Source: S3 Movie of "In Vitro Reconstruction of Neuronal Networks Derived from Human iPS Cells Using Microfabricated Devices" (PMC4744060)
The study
The authors turn one human iPS cell line (201B7) into peripheral (PNS) neurons, central (CNS) neurons and cardiomyocytes, and culture pairs of these cell types in a PDMS device. The device has two wells joined by 20 microtunnels (5 µm high, 50 µm wide, at least 1 mm long), designed to exclude neuronal cell bodies and let neurites in.

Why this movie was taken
It belongs to the PNS neuron and cardiomyocyte co-culture. PNS neurons were plated in the left well; about two weeks later, cardiomyocyte aggregates were placed in the right well. The movie was taken 44 days after plating the PNS neurons. Cells are loaded with the calcium dye Fluo-4 (shown green, brighter when calcium rises); the dye does not distinguish cell types. Single panel, wide-field fluorescence, region 1 mm × 1 mm, played 3 times faster than real time. The methods give 14 frames/s for cardiomyocyte recordings. No clock or scale bar is printed, no stimulation is mentioned for this movie, and no structures are labelled.

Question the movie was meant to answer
What do the co-cultured cells look like in the device, and does calcium signal or position change over time, and where?

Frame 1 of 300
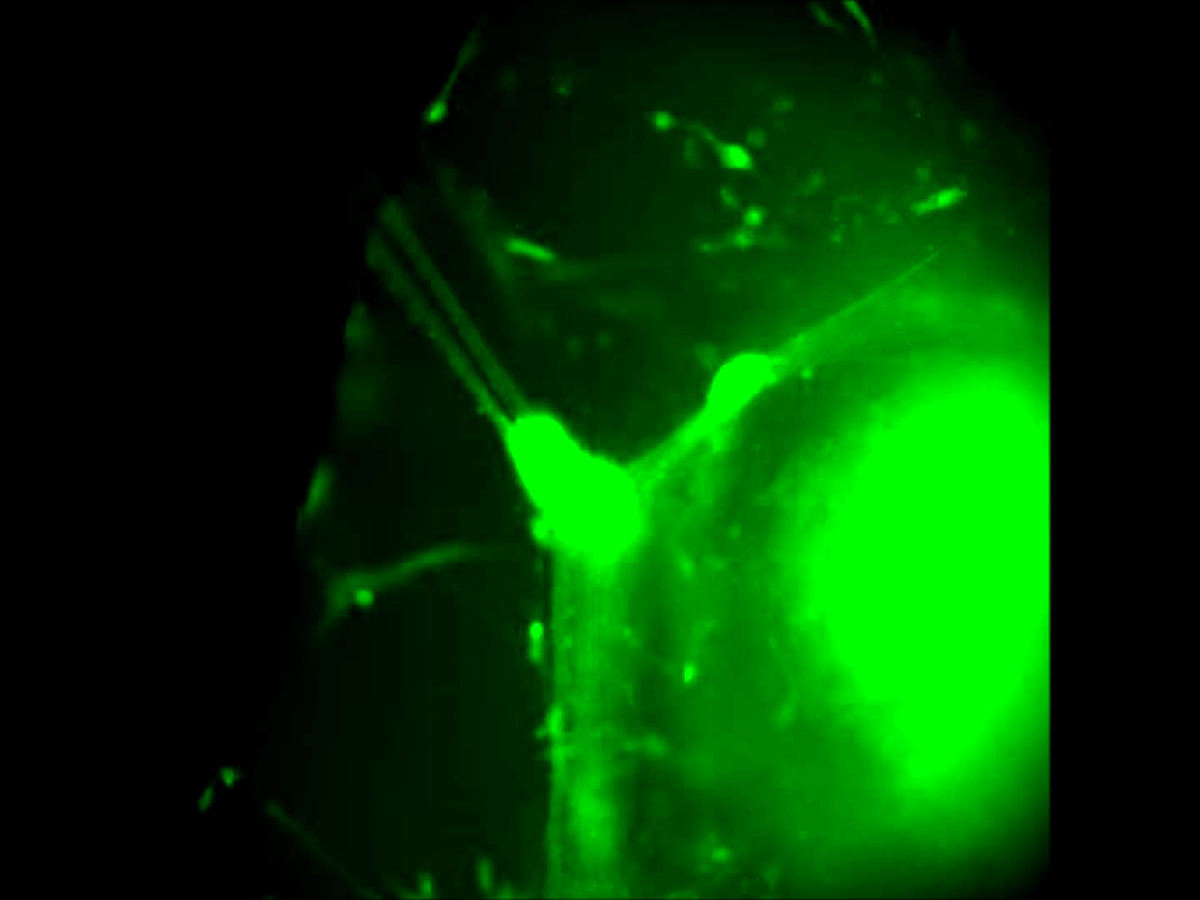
This culture pairs human iPS-derived peripheral neurons with cardiomyocytes from the same line, so that neurites growing through the microtunnels can reach heart cells. Cardiomyocytes beat spontaneously: each action potential opens L-type calcium channels, the entering calcium triggers release from the sarcoplasmic reticulum, myofilaments shorten, and pumps and exchangers then clear the calcium. In the body, autonomic axons tune this rhythm by releasing noradrenaline or acetylcholine. With no stimulation mentioned, the recording can probe spontaneous calcium activity and movement, but cannot by itself show that neurons drive the heart cells.

The large, thick, rounded mass is probably a cardiomyocyte aggregate. Beside it, a compact cell cluster sends out taut, straight cords, one passing through a smaller cluster and skirting the aggregate's border. Their parallel strands suggest bundled neurites under tension, with the clusters perhaps ganglion-like groups of neurons; Fluo-4 cannot confirm this, and strands of cardiac or other non-neuronal cells remain possible. Scattered spindle-shaped and process-bearing cells lie around them.

The cells retain dye, suggesting intact membranes, but brightness here also reflects thickness and dye loading. One frame cannot place the aggregate within a beat, and because its core is saturated, calcium transients may show only at its dimmer rim, and contraction as tugging on the attached cords.

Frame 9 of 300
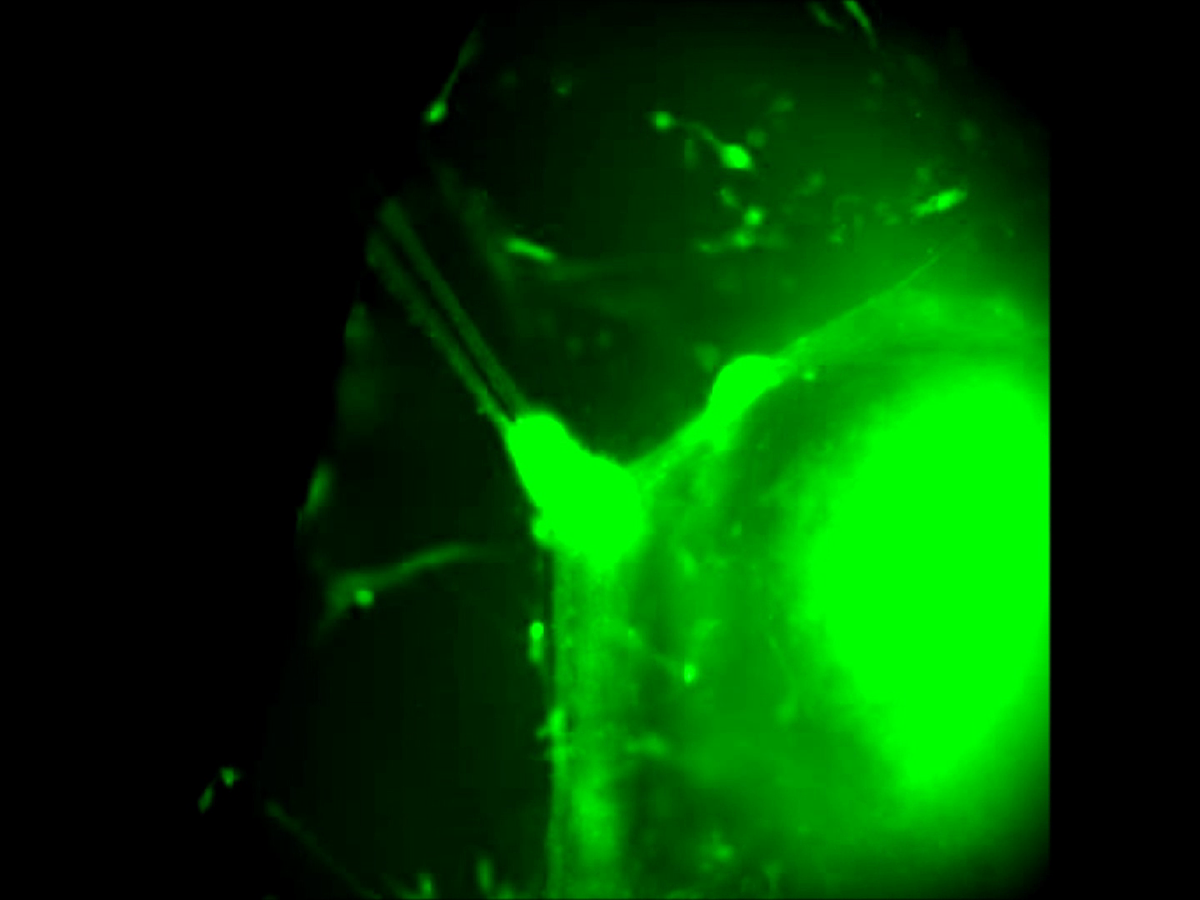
The cardiac tissue goes from rest into the start of a beat. Fluo-4 stays at its resting level through frame 6, jumps at frame 7 and peaks at frame 9, around the aggregate's border and in the sheet beside it. By frame 9 the small cluster has shifted about 3 µm toward the aggregate and the cord's far end has been pulled about 5 µm out of line.

Calcium rising just before movement is the order expected of excitation–contraction coupling: calcium released from the sarcoplasmic reticulum binds troponin C, and cross-bridges then shorten the cells. The broad, near-simultaneous rise suggests cardiomyocytes coupled through gap junctions. Out-of-focus light from the aggregate contributes much of the glow, but a strand and a process-bearing cell between the descending cord and the aggregate brighten more sharply than their surroundings, so some cells in the sheet probably carry the transient themselves.

The cord is probably being pulled passively, and so is a spindle-shaped cell just beyond its tip, which moves with it. Scattered cells farther away keep their positions, which argues against stage drift. The saturated clusters could hide their own calcium changes, so neuronal involvement remains untested.

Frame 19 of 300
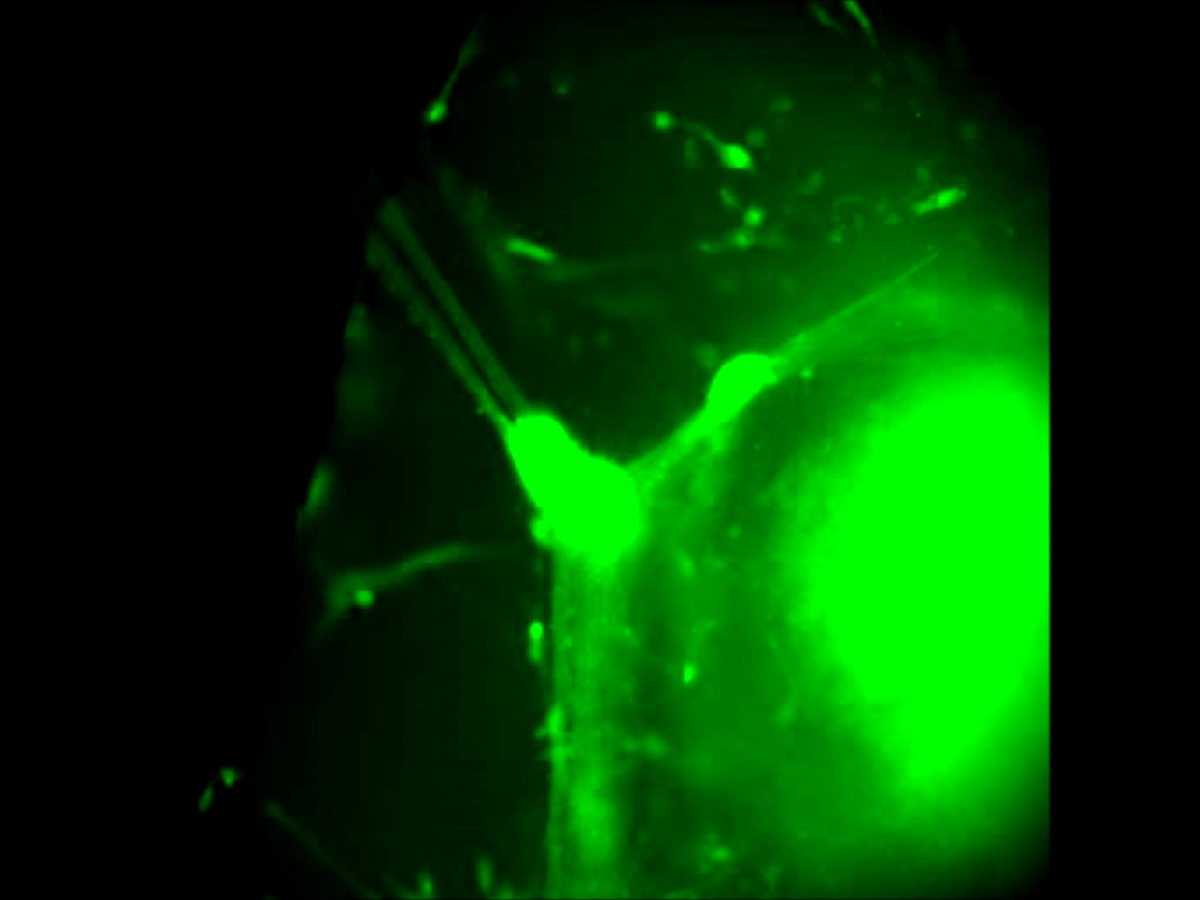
The cardiac tissue reaches peak shortening and then relaxes, completing the beat begun by the earlier rise. Fluo-4 falls by half within about 4 frames of its peak and is close to its resting level by frame 19, whereas the rise took only one or two images. Each image is stored twice, so the 14 frames/s rate cannot be applied frame by frame; if the file plays at 30 frames/s and three times real speed, one frame is about 0.1 s and this interval about 1 s. Slow decay after a fast rise is typical of cardiomyocyte calcium transients: release is abrupt, while SERCA pumps calcium back into the sarcoplasmic reticulum and the sodium–calcium exchanger expels the rest. As calcium leaves troponin C, cross-bridges detach.

The small cluster and the cord's far end are pulled furthest at frames 11–13, after the calcium peak, and return by frame 19. The aggregate's upper border draws inward to about frame 15 and then moves slightly outward while the signal falls. Dimming alone would only shrink the saturated area, so this supports real mechanical relaxation, with passive elastic recoil of the attached cord.

Distant cells and the large cluster's far cords barely change, so the transient stays associated with the cardiac side. One cycle cannot establish a rhythm, and nothing here shows neuronal control.

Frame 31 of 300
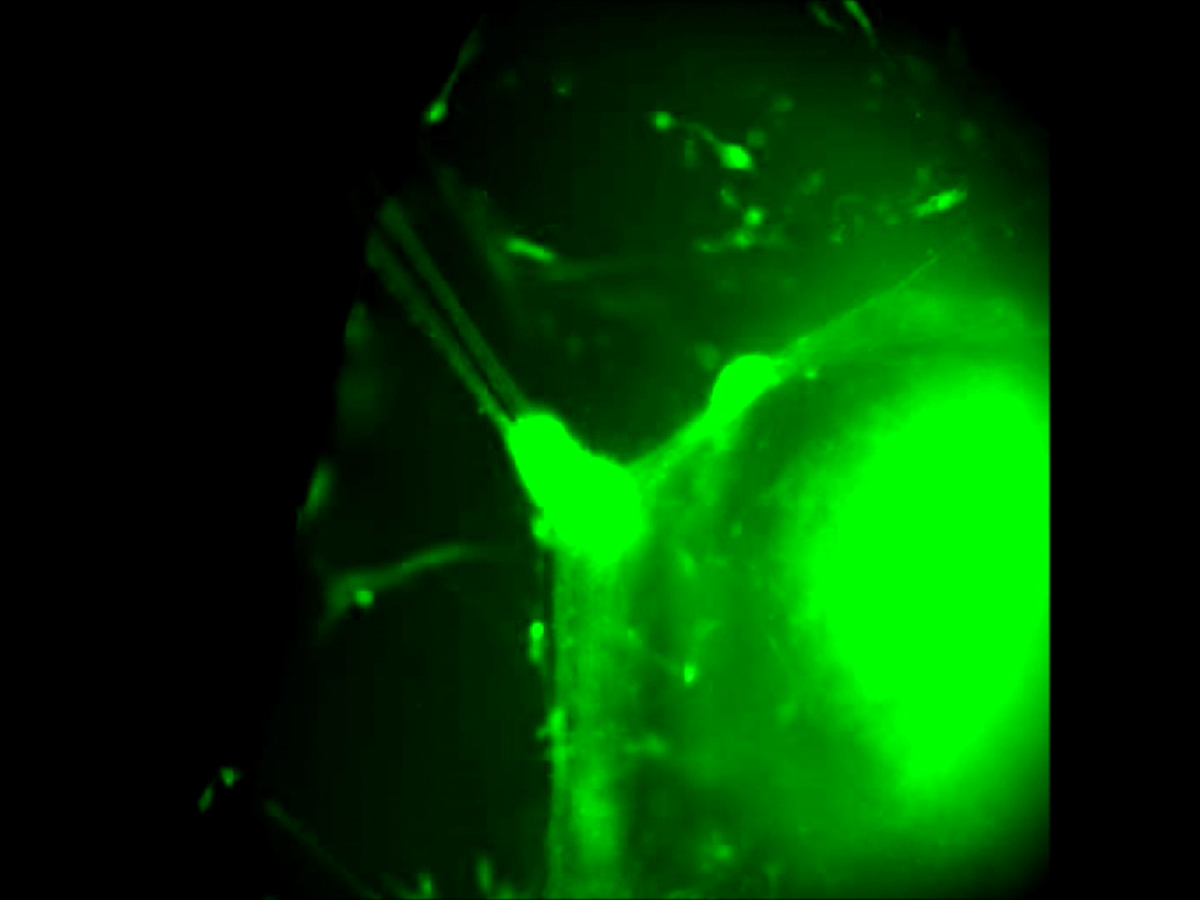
The cardiac tissue fires again, repeating the earlier sequence of calcium rise, then shortening. It stays near rest through frame 24, then Fluo-4 rises together around the aggregate and in the adjoining sheet at frame 25, peaks at 27 and has lost more than half of its rise by frame 31. Movement lags by about one image: the cord is still straight at frame 25, is bent by frame 27, and is pulled furthest with the small cluster at frames 29–31, when the aggregate's upper border has drawn inward. Force outlasting the calcium peak fits slow cross-bridge cycling.

The two rises are 18 frames apart, about 1.8 s if one frame is 0.1 s, or roughly 33 beats per minute. This fits spontaneous pacemaking, as in other iPS-derived cardiomyocytes, where the membrane probably depolarises between beats through HCN and sodium–calcium exchange currents. One interval cannot show regularity. Distant cells stay steady, and no separate neuronal signal precedes the beat, although saturation could hide one.

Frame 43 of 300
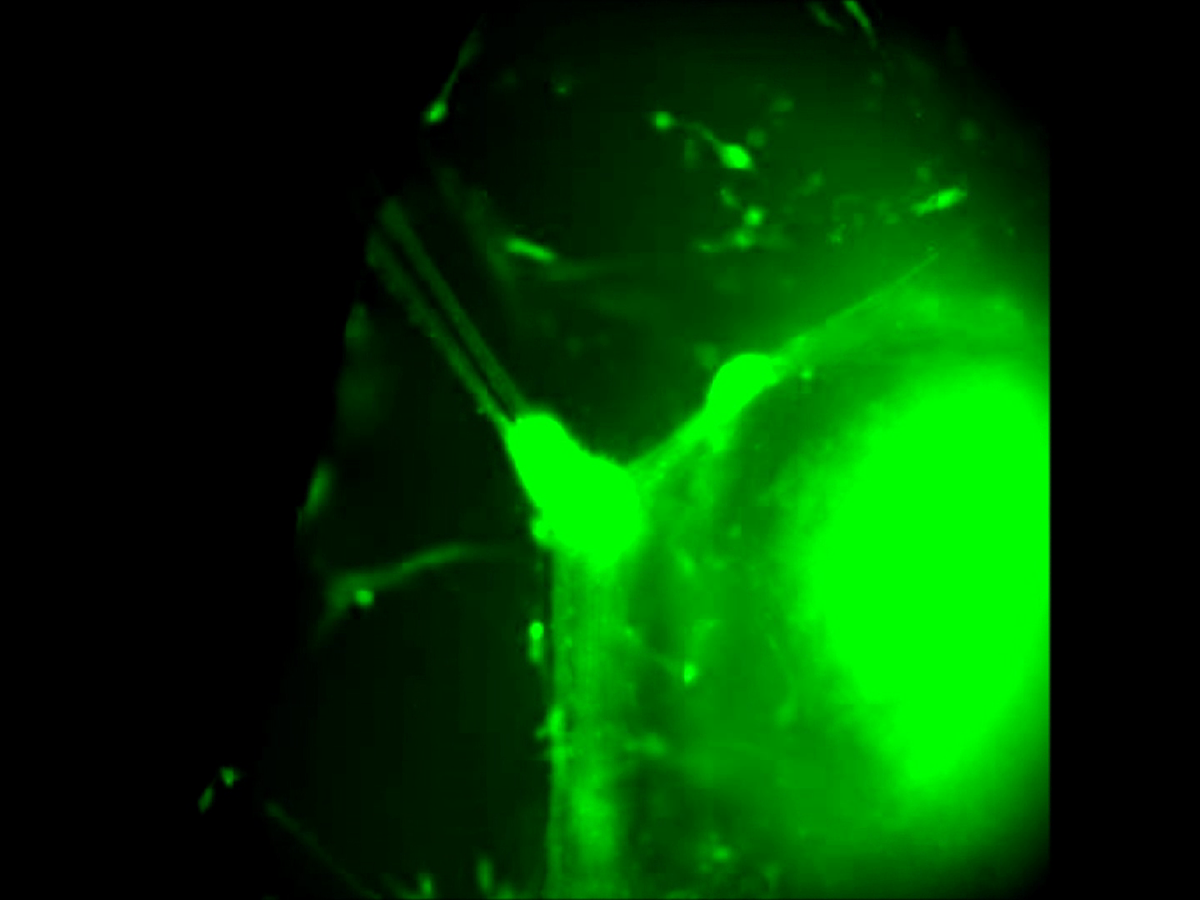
The cardiac tissue relaxes from its second beat and appears to start a third. Fluo-4 fades gradually around the aggregate and in the adjoining sheet through about frames 37–41, as expected while SERCA and the sodium–calcium exchanger clear calcium. The mechanical load comes off with it: the cord's bent far end straightens and the small cluster slips slightly back from the aggregate, again fitting passive recoil.

By frame 43 the glow around the aggregate's upper border and in the sheet has risen again, while the cord remains straight, so calcium is probably climbing before force develops. One frame makes this onset provisional, but it falls about 17–19 frames after the last, close to the previous interval. Two similar intervals favour a regular pacemaker, with calcium and tension recovering before each new firing.

Scattered distant cells keep their brightness and position. No separate neuronal transient is visible, so intrinsic cardiac pacing remains the simplest explanation, though neuronal modulation is untested.

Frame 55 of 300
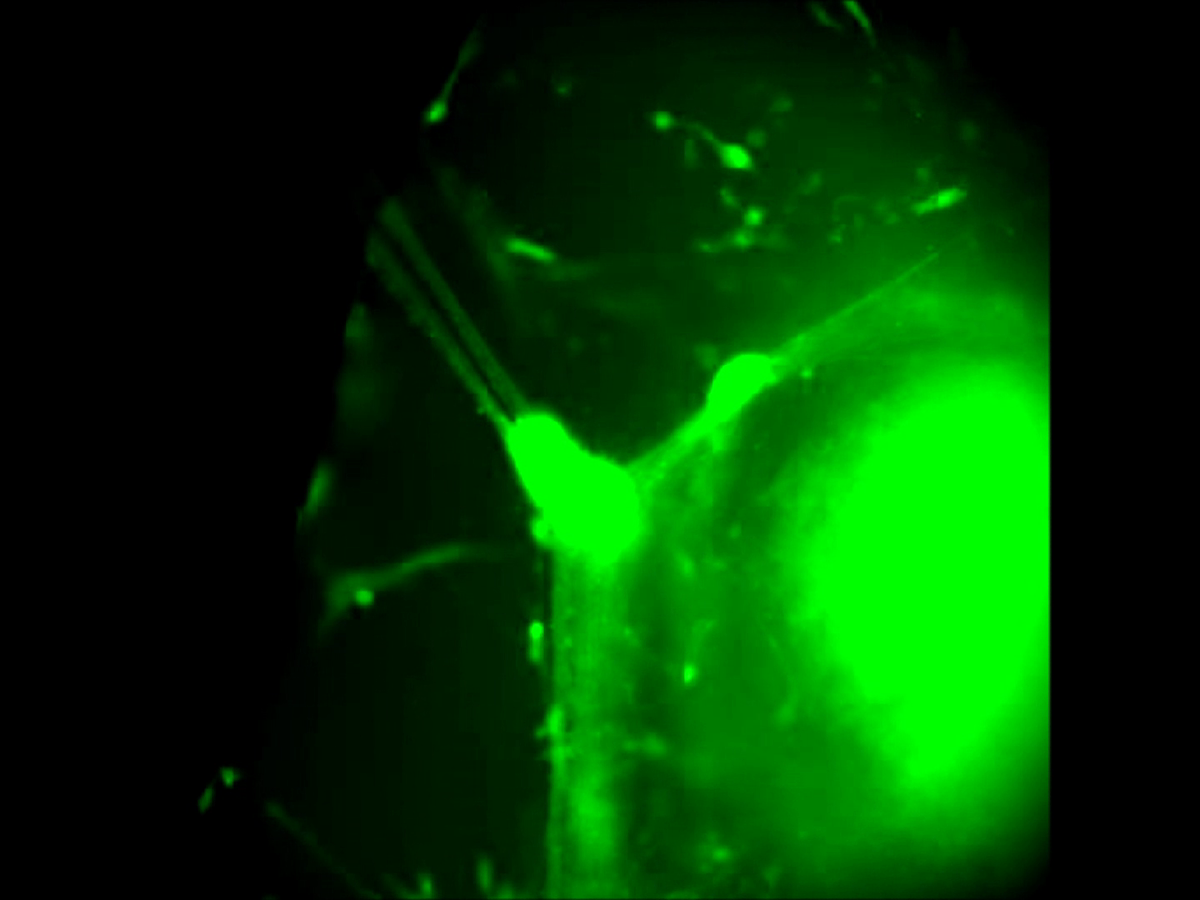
The cardiac tissue completes its third beat, confirming the calcium rise provisionally identified at frame 43. Fluo-4 peaks around the aggregate and in the adjoining sheet at about frame 45, then declines to frame 55. Force again follows calcium: the small cluster and the cord's far end begin to shift at frame 45 and are pulled furthest at 47–49, with the aggregate's upper border drawn inward by 49–51. The cord is nearly straight again by about frame 53 and the border moves slightly outward by 55.

By then Fluo-4 has lost most of its rise, so tension falls behind the calcium signal rather than ahead of it. Cross-bridges are probably detaching as SERCA and the sodium–calcium exchanger lower cytosolic calcium, letting stretched tissue recoil. No fourth rise has begun, so the cells are in late recovery, when sodium and calcium channels would be regaining availability and stores refilling.

Three similar cycles strengthen the case for a steady intrinsic pacemaker. Scattered cells and the large cluster's far cords show no transient of their own, so any neuronal contribution remains unseen.

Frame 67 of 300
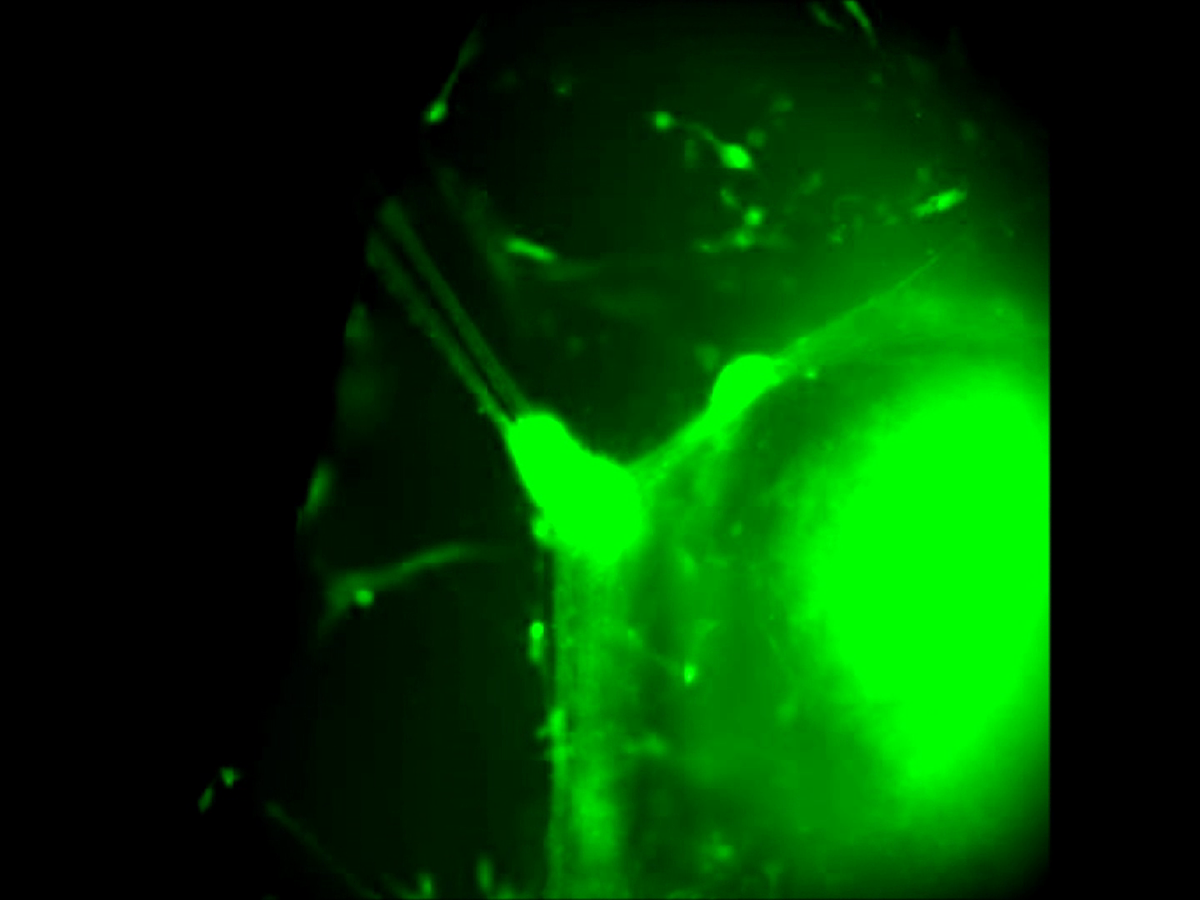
The cardiac tissue fires a fourth time and is under tension by frame 67. Fluo-4 stays low through frame 60, is raised at frame 61 around the aggregate and in the adjoining sheet, and has lost about half of its rise by frame 67. Force again comes later: at frame 67 the cord's far end is kinked, the small cluster has shifted toward the aggregate and the upper border has drawn inward.

Onset falls 18 frames after the third, so three successive intervals agree within the sampling error, near 33 beats per minute if one frame is 0.1 s. That consistency fits one dominant pacemaker site capturing the whole coupled tissue, although this sampling cannot locate it or resolve conduction.

The pull fades with distance: the large cluster's far cords hold their lines, probably because the cluster is anchored to the substrate. Distant cells show no transient, so neuronal influence remains untested.

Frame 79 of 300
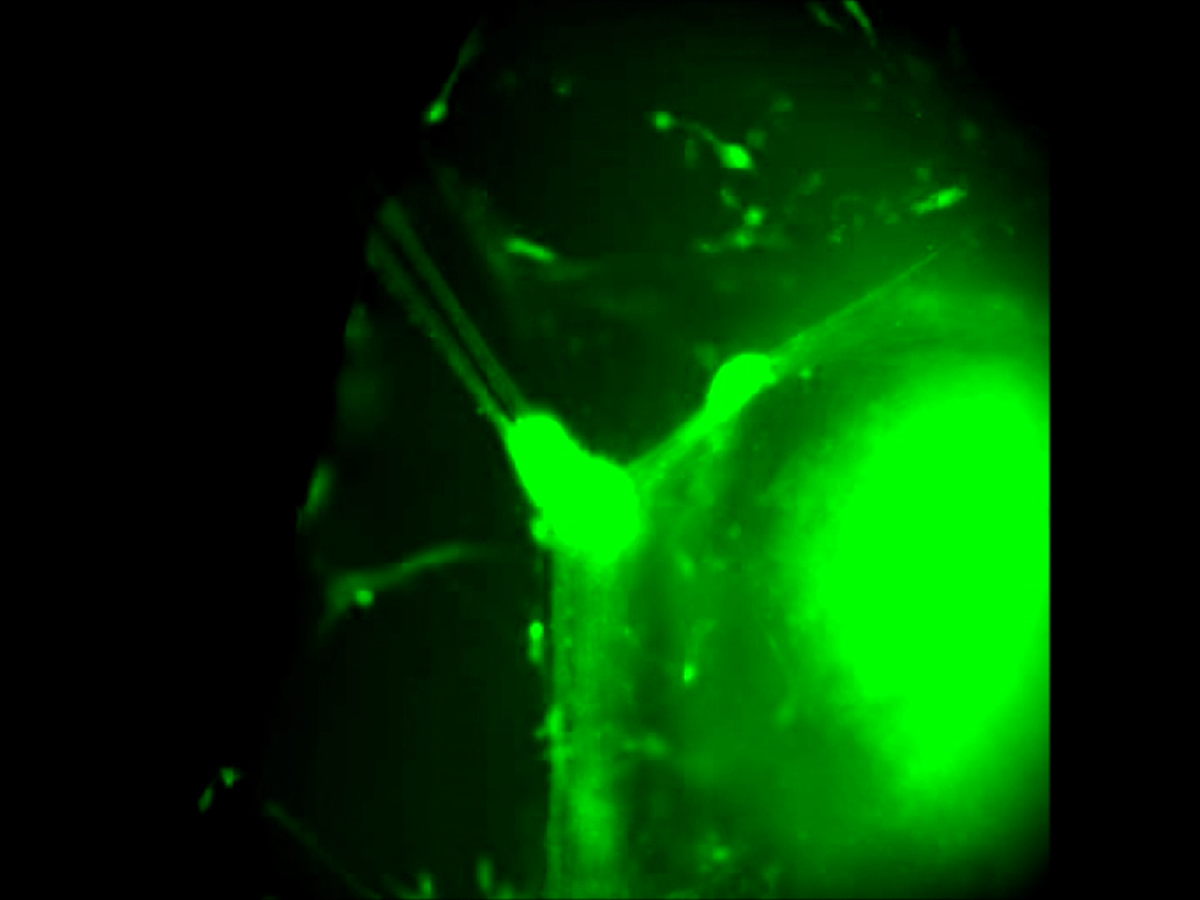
The cardiac tissue spends this interval recovering from its fourth beat, unloading its neighbours before calcium clearance is complete. The aggregate's upper border moves back outward and the cord's far end straightens over about frames 69-73, while Fluo-4 in the adjoining sheet keeps fading more slowly toward frame 79. Tension probably drops once calcium no longer keeps enough thin filaments activated, while SERCA and the sodium-calcium exchanger continue lowering calcium toward its diastolic level.

The small cluster slips away from the aggregate as the load comes off. The large cluster's near edge and the cord descending from it also seem to shift slightly the same way, so the pull probably reaches a little farther than I suggested; the paired cords on its far side hold their lines.

A fifth beat is due about now, but no clear rise is visible yet, which the sampling error allows. Distant cells remain steady, so there is still no separate neuronal signal.

